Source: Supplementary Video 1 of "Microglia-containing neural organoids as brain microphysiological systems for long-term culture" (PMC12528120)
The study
The authors build human brain organoids containing microglia. Neural progenitors and premature microglia, both derived from the human iPSC line NIBSC-8, are aggregated together in U-bottom 96-well plates, then grown with shaking in 6-well plates without added microglia-specific factors.

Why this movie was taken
To view the microglia live inside the organoid. Premature microglia were stained with the lipophilic far-red membrane dye DiD' oil before being mixed with unlabelled neural progenitors. Magenta is most likely this dye; other cells are not labelled. Single panel, no treatment mentioned. Live far-red imaging was on a Yokogawa spinning-disk high-content microscope at 37 °C and 5% CO2. The printed clock (apparently h:min:s) runs from 00:00:00 to 18:59:58, about 19 h in 21 frames, so roughly one frame per hour. Scale bar 10 µm. Organoid age, objective and whether frames are projections or single planes are not stated for this file.

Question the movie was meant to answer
Where are the labelled cells in the organoid, what shapes do they have, and what do they do over time?

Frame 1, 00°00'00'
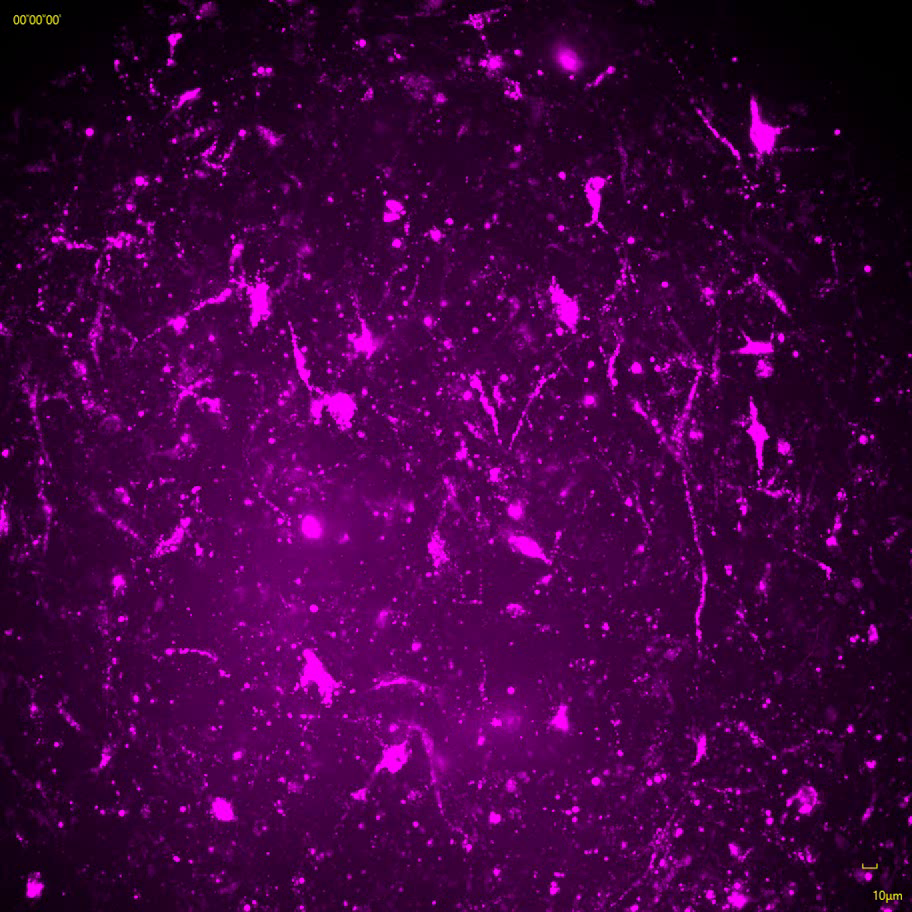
This is a human brain organoid, with iPSC-derived microglial precursors living among unlabelled neural progenitors and whatever neurons and glia these have produced. Microglia are the brain's resident macrophages. In other live brain preparations they extend and retract actin-driven processes to sample their surroundings, crawl through tissue and engulf debris. DiD sits in membranes and was loaded before mixing, so it reports where the microglial membrane went, not current microglial identity: division dilutes it, and shed vesicles or engulfed remains can carry it to neighbours. The next 19 h will test whether these cells move, remodel or stay put.

At the start, the brightest cells are already scattered singly through the tissue rather than clumped, so the precursors have mixed in and persisted. Their bodies, roughly 15–25 µm long, are mostly irregular or spindle-shaped with one or a few short, thick processes; a few are rounded. This suggests immature or motile microglia more than highly branched, surveying ones, though thin branches may be too faint to see. Abundant dye puncta between them are probably vesicles, debris or internalised membrane. Beaded fibres, one nearly 200 µm long, are unusually long for microglial processes and may be neural processes that acquired dye. One frame cannot show motility or phagocytosis.

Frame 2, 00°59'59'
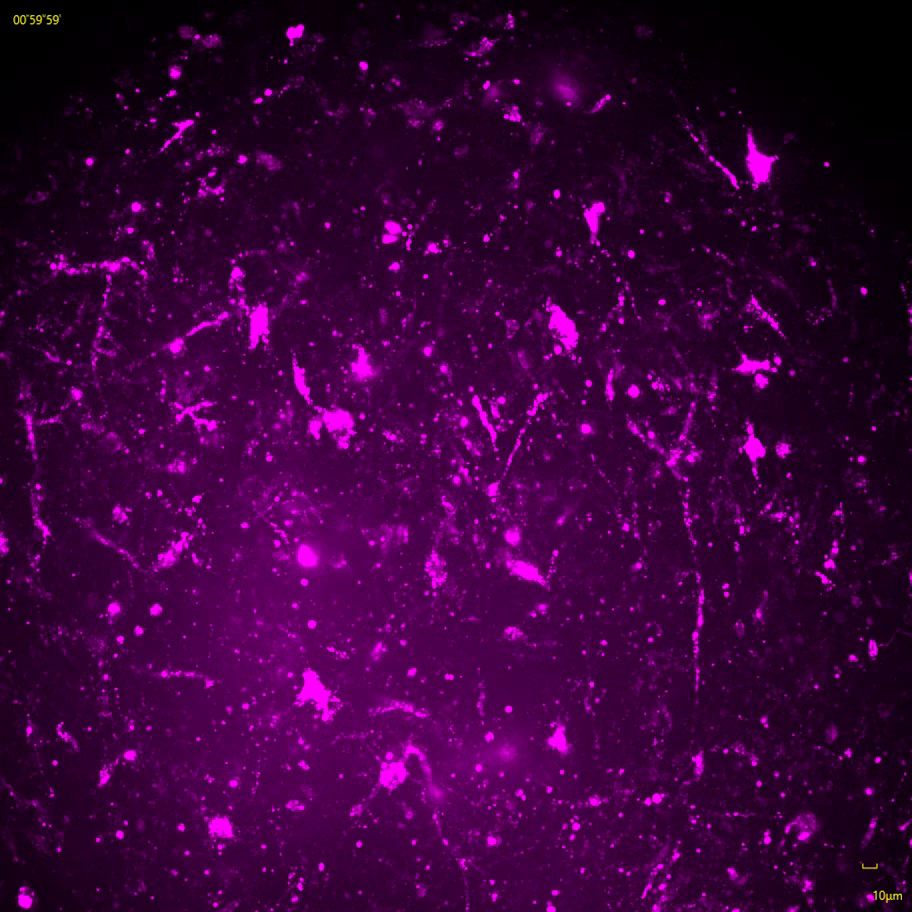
Over this first hour the labelled cells remodel their processes but do not clearly migrate. Nearly every cell, fibre and punctum moves the same way by roughly 10–20 µm, so the organoid itself is drifting or settling. The amount varies across the tissue, suggesting slight rolling or deformation, and neighbours largely keep their arrangement.

Against that shared motion, a few cells change shape. One spindle-shaped cell draws in from about 60 to 40 µm, its two end processes shortening around a thicker body. A smaller cell nearer the organoid's edge loses the forked tip of its trailing process and the ring-like hollow at its other end. Microglia elsewhere retract processes this way through actin turnover and actomyosin contraction, so this is probably sampling or preparation to move, though tilting out of focus could shorten thin tips too.

The beaded fibres, including the long one and the V-shaped pair, mostly keep their form, which fits stable neural processes or dye-marked tracks better than exploring microglial arms. No engulfment is resolved.

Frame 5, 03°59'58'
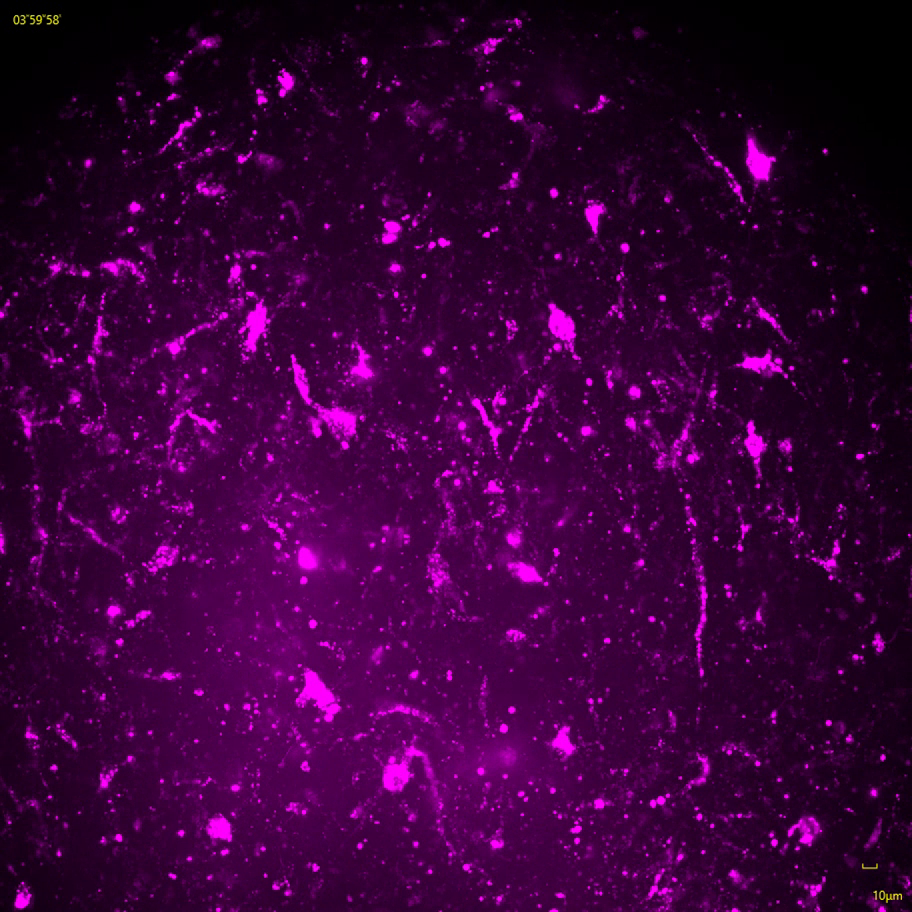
Migration can now be told apart from tissue drift. The organoid has largely settled, with most labelled bodies within a few micrometres of their earlier positions, yet one compact cell near the outer edge travels steadily inward by about 30 µm, roughly 10 µm/h, closing on a punctum that barely moves. Its body becomes more irregular on the way, which fits crawling, probably by actin-driven protrusion and rear contraction.

Other cells remodel in place. A small star-shaped cell gives up several short arms while one extends away from its centre to about 30 µm, leaving an inverted V. This is the clearest evidence so far of microglia-like process turnover. A nearby granular cell changes from a compact streak to a looser cluster of puncta, perhaps from vesicle redistribution or early breakdown.

Not all the beaded fibres are stable: one arm of the V-shaped pair shortens and the T-shaped fibre breaks into separate clumps, though focus may contribute. Engulfment remains unresolved.

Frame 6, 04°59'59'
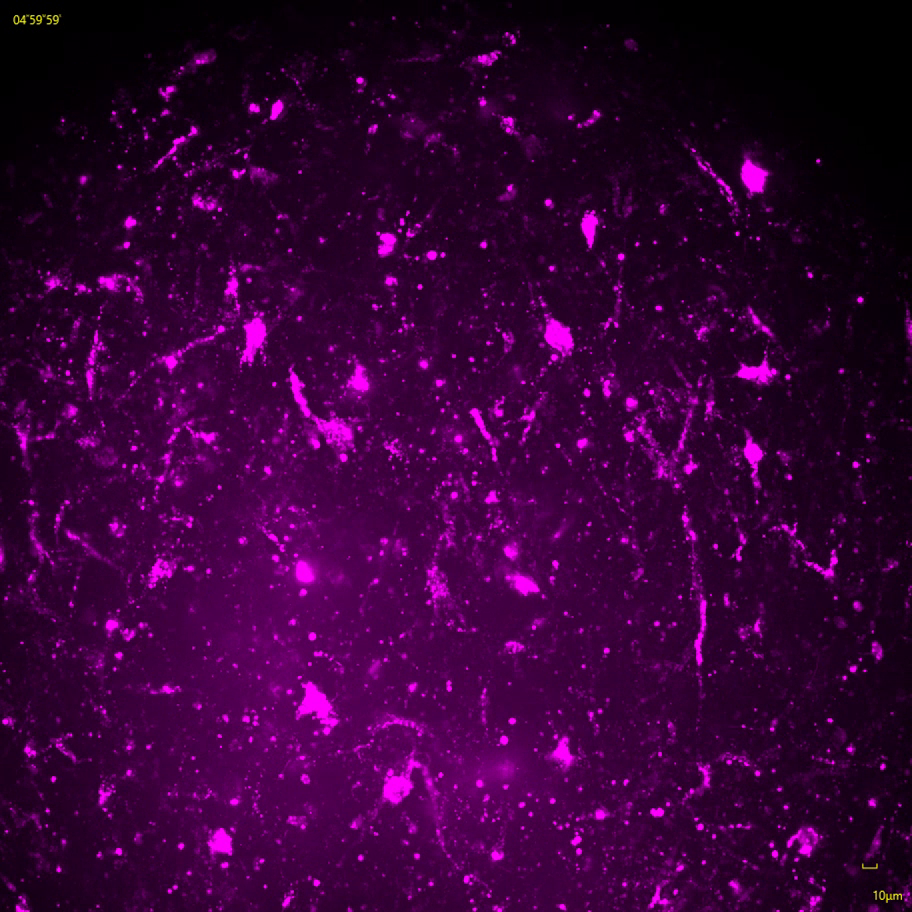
The migrating cell near the outer edge is still crawling inward. An hour ago it lay on the rim side of a neighbouring punctum and now it is level with it, a relative gain of about 10 µm, so its pace holds near 10 µm/h while its body becomes slightly smaller and smoother. Most other labelled structures shift together by roughly 8 µm, so the whole organoid has slipped again after three quiet hours.

Other cells stay put but redistribute their membrane. One large oval cell loses the short tail on its deeper side while a thin beaded process becomes visible on the opposite side. This suggests a change of polarity, probably through local actin assembly and contraction, although tilt or a focus change could contribute. The bright cell at the rim draws in its pointed tip and rounds up, without clear travel.

One arm of the V-shaped pair shortens further while the other persists, and a second V of fibres nearby looks sharper, probably from a focus change. Engulfment is still not seen.

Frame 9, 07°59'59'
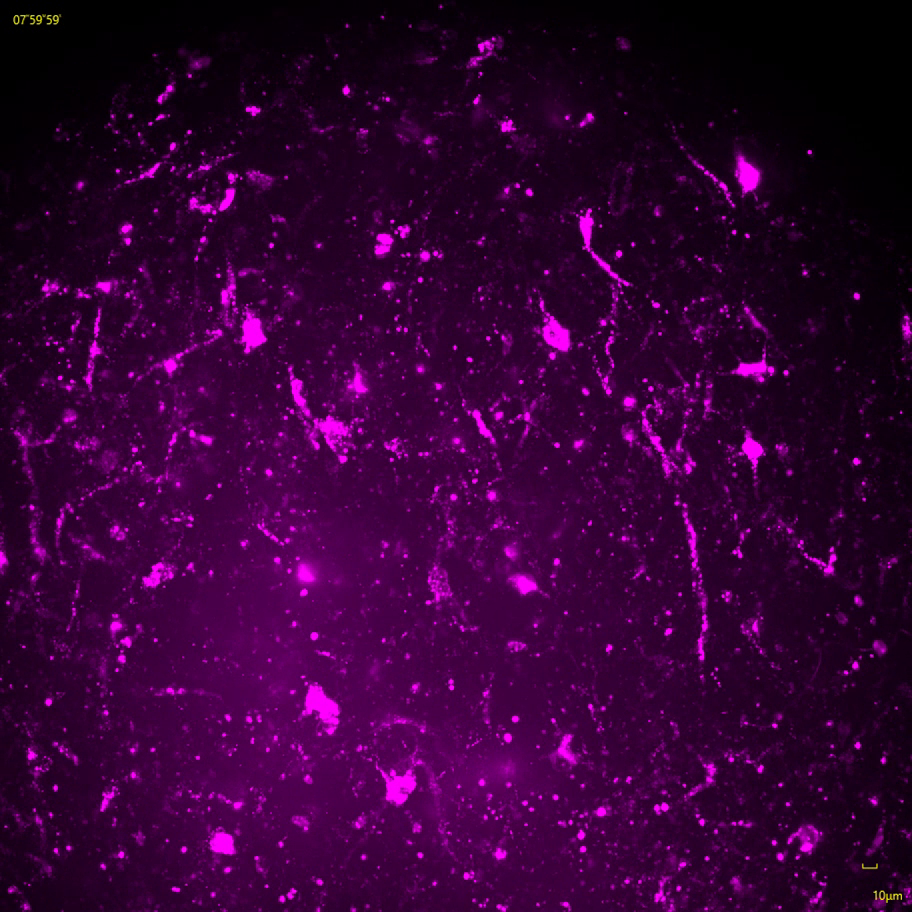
Exploration and crawling now occur side by side. A compact cell near the rim, previously tapered toward the organoid interior, sends a process inward. A thin beaded connection appears in the first hour, and by the end a thick arm about 40 µm long meets a beaded fibre. Its body hardly moves, so this is real outgrowth, probably actin-driven. The fibre also becomes visible farther inward, so it may be a guide, a neighbour's process or part of the same cell.

The migrating cell's best-matching track passes its reference punctum and continues inward for about 70 µm, or 20–25 µm/h, faster than before. It is small and round early on, then elongated and curved beside a granular cluster, consistent with amoeboid crawling. Hourly sampling leaves its identity inferred, and contact with the cluster does not show engulfment.

Deeper in the tissue, one stationary cell sprouts several short arms, while the longest fibre keeps its course, supporting a stable neural process or dye-marked track.

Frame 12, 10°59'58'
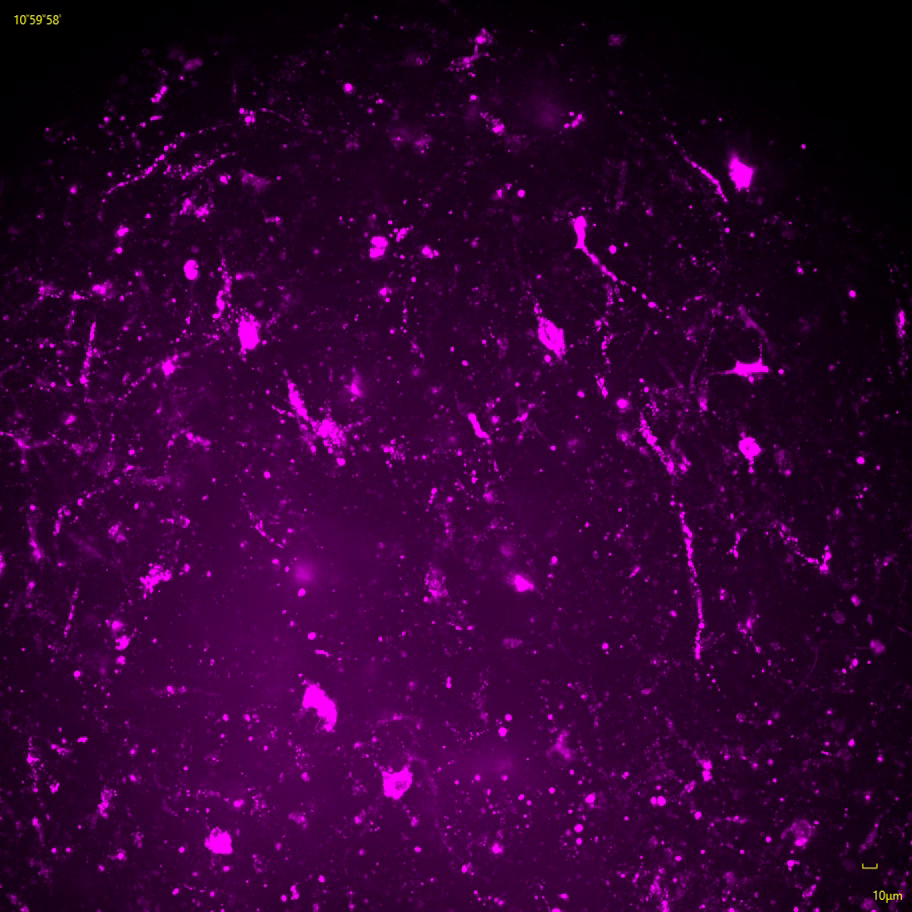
The migrating cell breaks contact with the granular cluster and crawls deeper, covering roughly 55 µm after tissue drift is subtracted. Its pace is uneven, fastest in the middle hour at about 25 µm. It changes from curved to irregular with short protrusions, then to a compact oval, which fits amoeboid cycles of protrusion and contraction. Much of the cluster stays behind, so this looks like a transient contact rather than complete engulfment.

Anchored cells keep exploring. The compact rim cell's arm forks: within an hour a beaded branch runs sideways from where it met the inward fibre, reaching 65–70 µm from the body. It is not visible an hour later and is back by the end, so it either retracts and regrows or tilts out of focus. Another cell near that side extends a pointed process sideways. The granular cell beside a spindle-shaped neighbour gains fine, beaded radiating processes, suggesting active remodelling more than breakdown.

Deeper in, the many-armed cell loses most of its short arms while its body keeps its size. That could be retraction, but a round cell farther inside blurs to a haze and fibres around the many-armed cell fade over the same hours, so the deeper tissue is leaving focus and reversal is not proven.

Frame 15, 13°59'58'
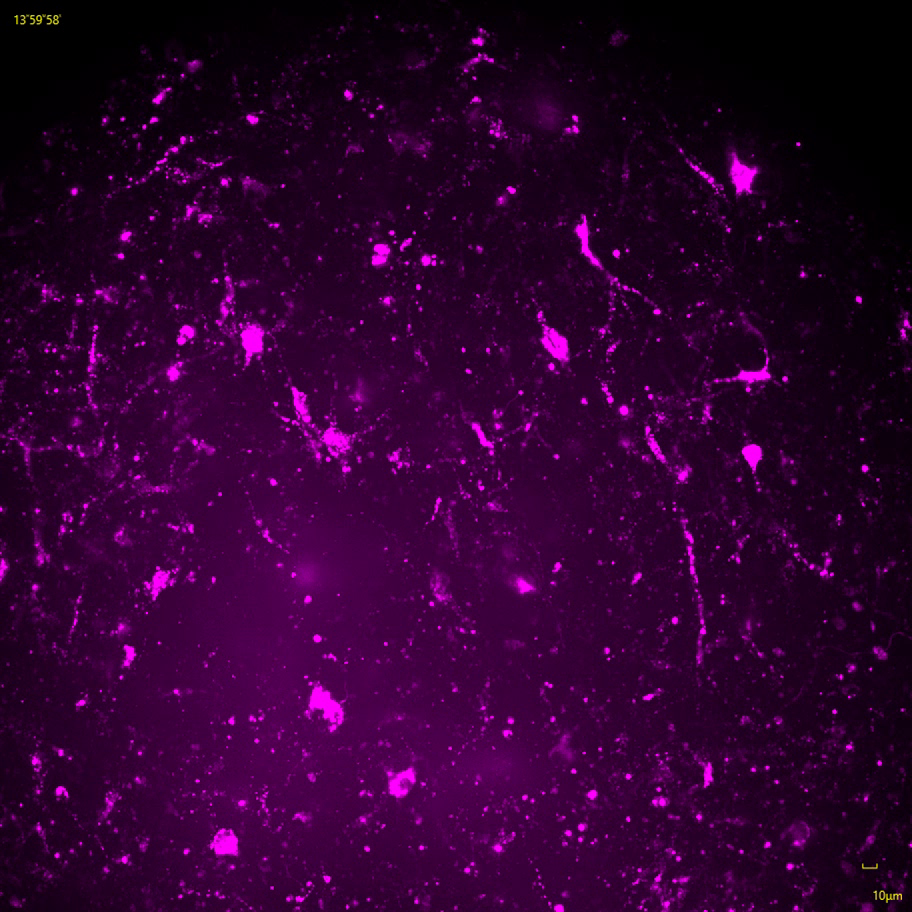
The migrating cell now shows how it may be crawling: it reaches first, then moves its body. Its best-matching track covers about 40 µm inward after tissue drift is subtracted, averaging 13 µm/h but unevenly. It elongates into two lobes, slows to about 5 µm in the middle hour while a thin process points deeper, then advances almost 20 µm to where that tip lay and rounds up. This suggests adhesion or probing by a leading process, followed by actomyosin-driven body translocation.

Most other bodies remain anchored while their processes change. The compact rim cell's inward arm thickens near the body and now appears continuous with two beaded branches, favouring the idea that the fibre it met is its own. The flattened cell lengthens its sideways process and joins a curved fibre, while a deeper neighbour becomes a teardrop with a thin tail.

The granular cell keeps its radiating processes, further weakening my breakdown reading. Engulfment remains unresolved.

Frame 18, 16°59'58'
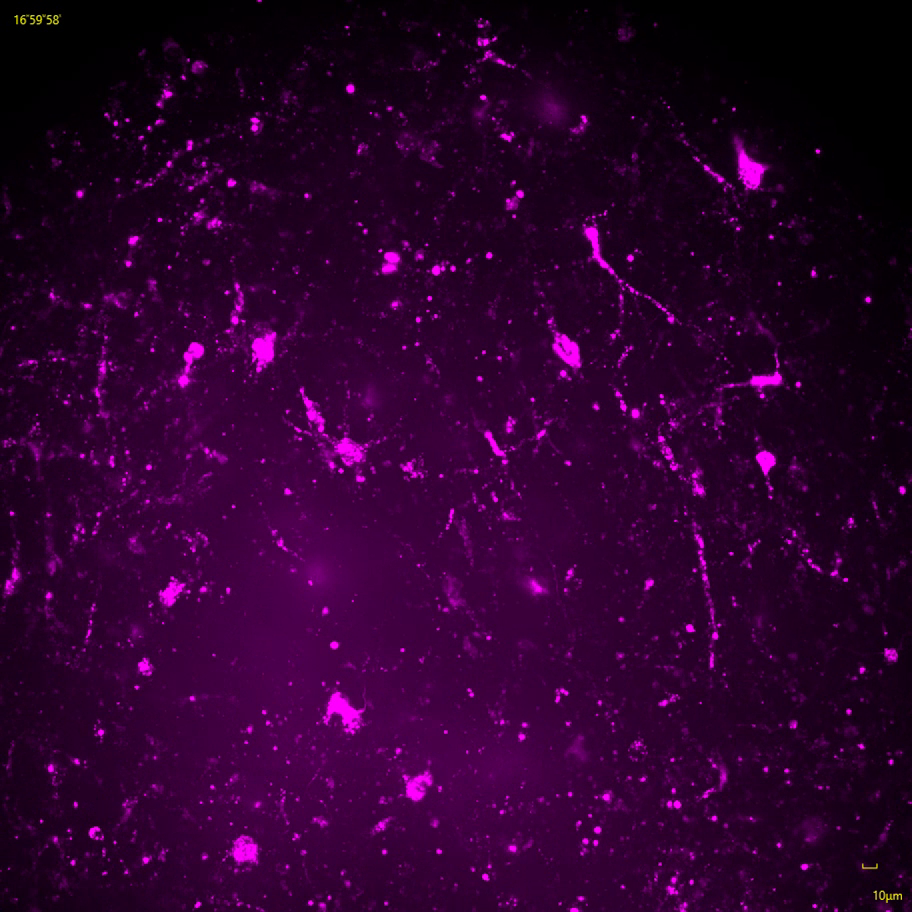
The migrating cell nearly stops, then reaches out again. It can be followed hour by hour as the round cell on the side opposite the compact rim cell: it moves only about 8 µm in three hours, almost none of it in the middle hour, after a 20 µm step just before. In the final hour it extends a tapering process that bridges about 20 µm, from cell centre to target, to a smaller labelled body. That body has sat almost still on a beaded fibre since the first frame, so it is a separate structure and not a newly swollen tip of the crawling cell. The bridge could be probing for the next step, contact with a neighbour, membrane transfer or early uptake, but neither body is enclosed.

Process remodelling continues elsewhere. The compact rim cell's sideways branch thickens and gains length, mainly by the second hour, while the inward one becomes fainter and more broken; probably cytoskeletal support shifts toward the stabilised branch, though focal tilt could exaggerate this. It also puts out fine beaded processes toward the rim and, by the end, on the side opposite the stabilised branch, so it is exploring several directions at once. The flattened cell draws its body into a short rod.

The granular cell's lasting radiating processes and the longest fibre's stable shaft show that remodelling is local.

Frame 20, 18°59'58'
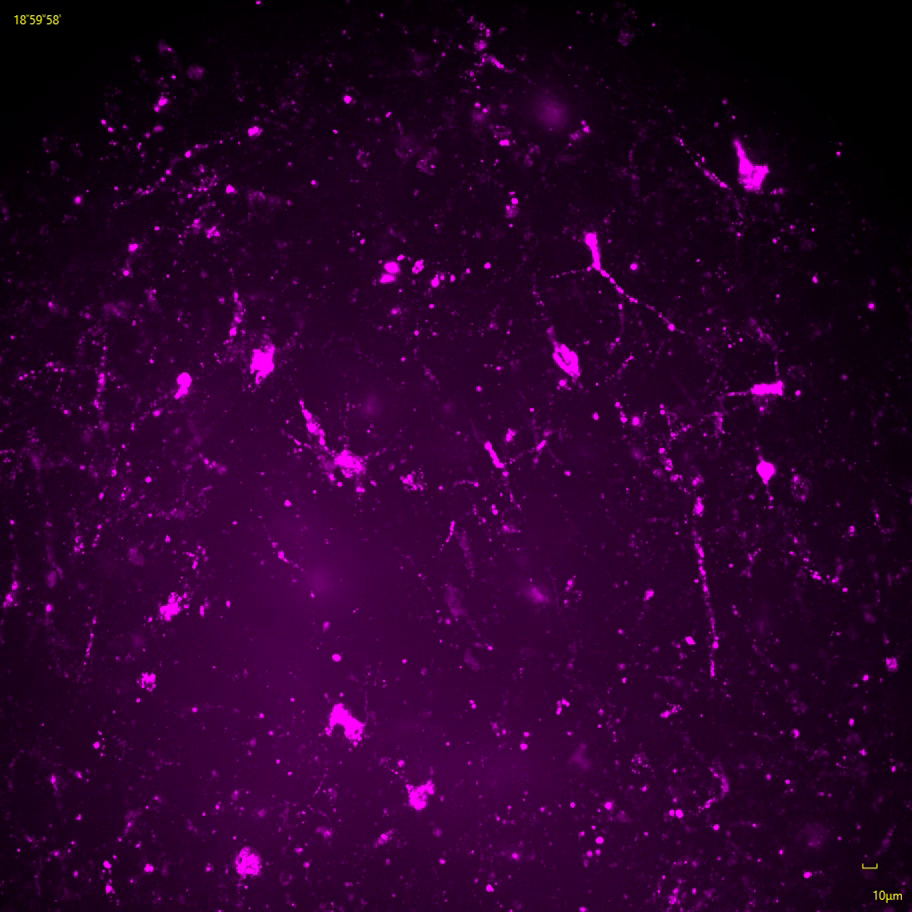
The migrating cell now advances onto the smaller labelled body it had bridged to. After subtracting tissue drift, it moves about 15 µm along the bridge's path, mostly in the first hour, ending as a round body with a short tail where the smaller body lay. This repeats the earlier reach-then-advance crawling, probably a leading process anchoring first and actomyosin pulling the body after it. The target was already there before the cell arrived, so the two have met, and they can no longer be told apart as separate bodies. Contact, overlap in depth, membrane merging or uptake all remain possible, since no enclosing cup is resolved.

The compact rim cell keeps its sideways branch, while the fine process on its opposite side, a broken row of beads when this interval began, becomes a continuous strand of roughly 30 µm and is still present at the end. It therefore continues to explore rather than committing to one branch. The short rod-like cell thickens slightly while its long side process becomes fainter, probably retracting or tilting out of focus.

Most other bodies stay anchored, although several deeper ones have blurred away as their tissue left focus. Across 19 h, the labelled population combines occasional crawling with frequent local process remodelling, while engulfment is never clearly shown.

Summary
The DiD-labelled microglial precursors sit singly among unlabelled brain organoid cells, and most hold their bodies in place while remodelling their processes. The organoid drifts, mostly in a few jumps, so only movement relative to neighbours counts. Between 5 and 8 h a compact cell near the rim extends an arm about 40 µm long. By 9 h the arm has forked, by 16 h its sideways branch is gaining, and by 17–18 h a fine process has formed on the opposite side. A deeper cell shows short arms around 8 h that are mostly gone by 11 h, though focus loss may contribute. One small cell, only about 8–12 µm across, crawls inward from the rim and can be followed hour by hour from 1 to 19 h. It travels about 220 µm on a nearly straight path, averaging 12 µm/h but ranging from almost zero to 26 µm/h, probably through cycles of actin protrusion and actomyosin contraction. It ends on a smaller labelled body that had been there from the start. Long beaded fibres change less, though some break up. Neither division nor engulfment is clearly shown.

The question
The movie answers this partly. Location is clear within the imaged region: at 0 h labelled cells are already scattered from the rim inward, and they remain so at 19 h, though depth is unknown. Shapes are fairly clear: round, spindle, teardrop, rod-like and modestly branched, with single cells changing among them (0, 8, 14 and 19 h). Behaviour is partly resolved: arm growth appears at 5–19 h and inward crawling at 1–19 h, but hourly sampling leaves the crawling track inferred between frames. The signal dims by about a third, and several deeper cells blur away from about 8 h onward, so the disappearance of deep arms or cells need not be retraction or death. DiD cannot prove current microglial identity, because lipophilic dyes can transfer to other cells, even without vesicles [PMC5699187]. Without a marker for targets, the movie cannot establish surveillance, phagocytosis or synaptic contact.

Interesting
First, the crawling cell met an older target. The smaller body lay on a beaded fibre from 0 h and hardly moved; the cell paused about 20–25 µm away between 14 and 16 h, bridged to it by 17 h and lay on it by 18 h. This could be contact, overlap in depth, merging or uptake; I am fairly sure of the meeting but not of its nature. Imaging every 2–5 minutes in three dimensions, with a genetic microglial reporter and a lysosomal dye, would test it.

Second, the many-armed cell's thin arms border a rounded unlabelled space, roughly 30 µm across, at 8 h, and its body contains a dark hollow at 14 h. This might reflect wrapping and a vacuole, or simply a neighbour and the nucleus. Confidence is low; nuclear, membrane and pH-sensitive cargo labels would distinguish these.

Third, a beaded fibre nearly 200 µm long at the start keeps at least 100 µm of its shaft on the same course for 19 h, while its forked end changes. It may be a dye-marked neural process, suggesting membrane transfer, or a contaminating neural cell labelled before mixing. I am moderately sure it is not an ordinary microglial arm. Staining for IBA1, neuronal tubulin and GFAP, plus a genetic reporter, would test this.

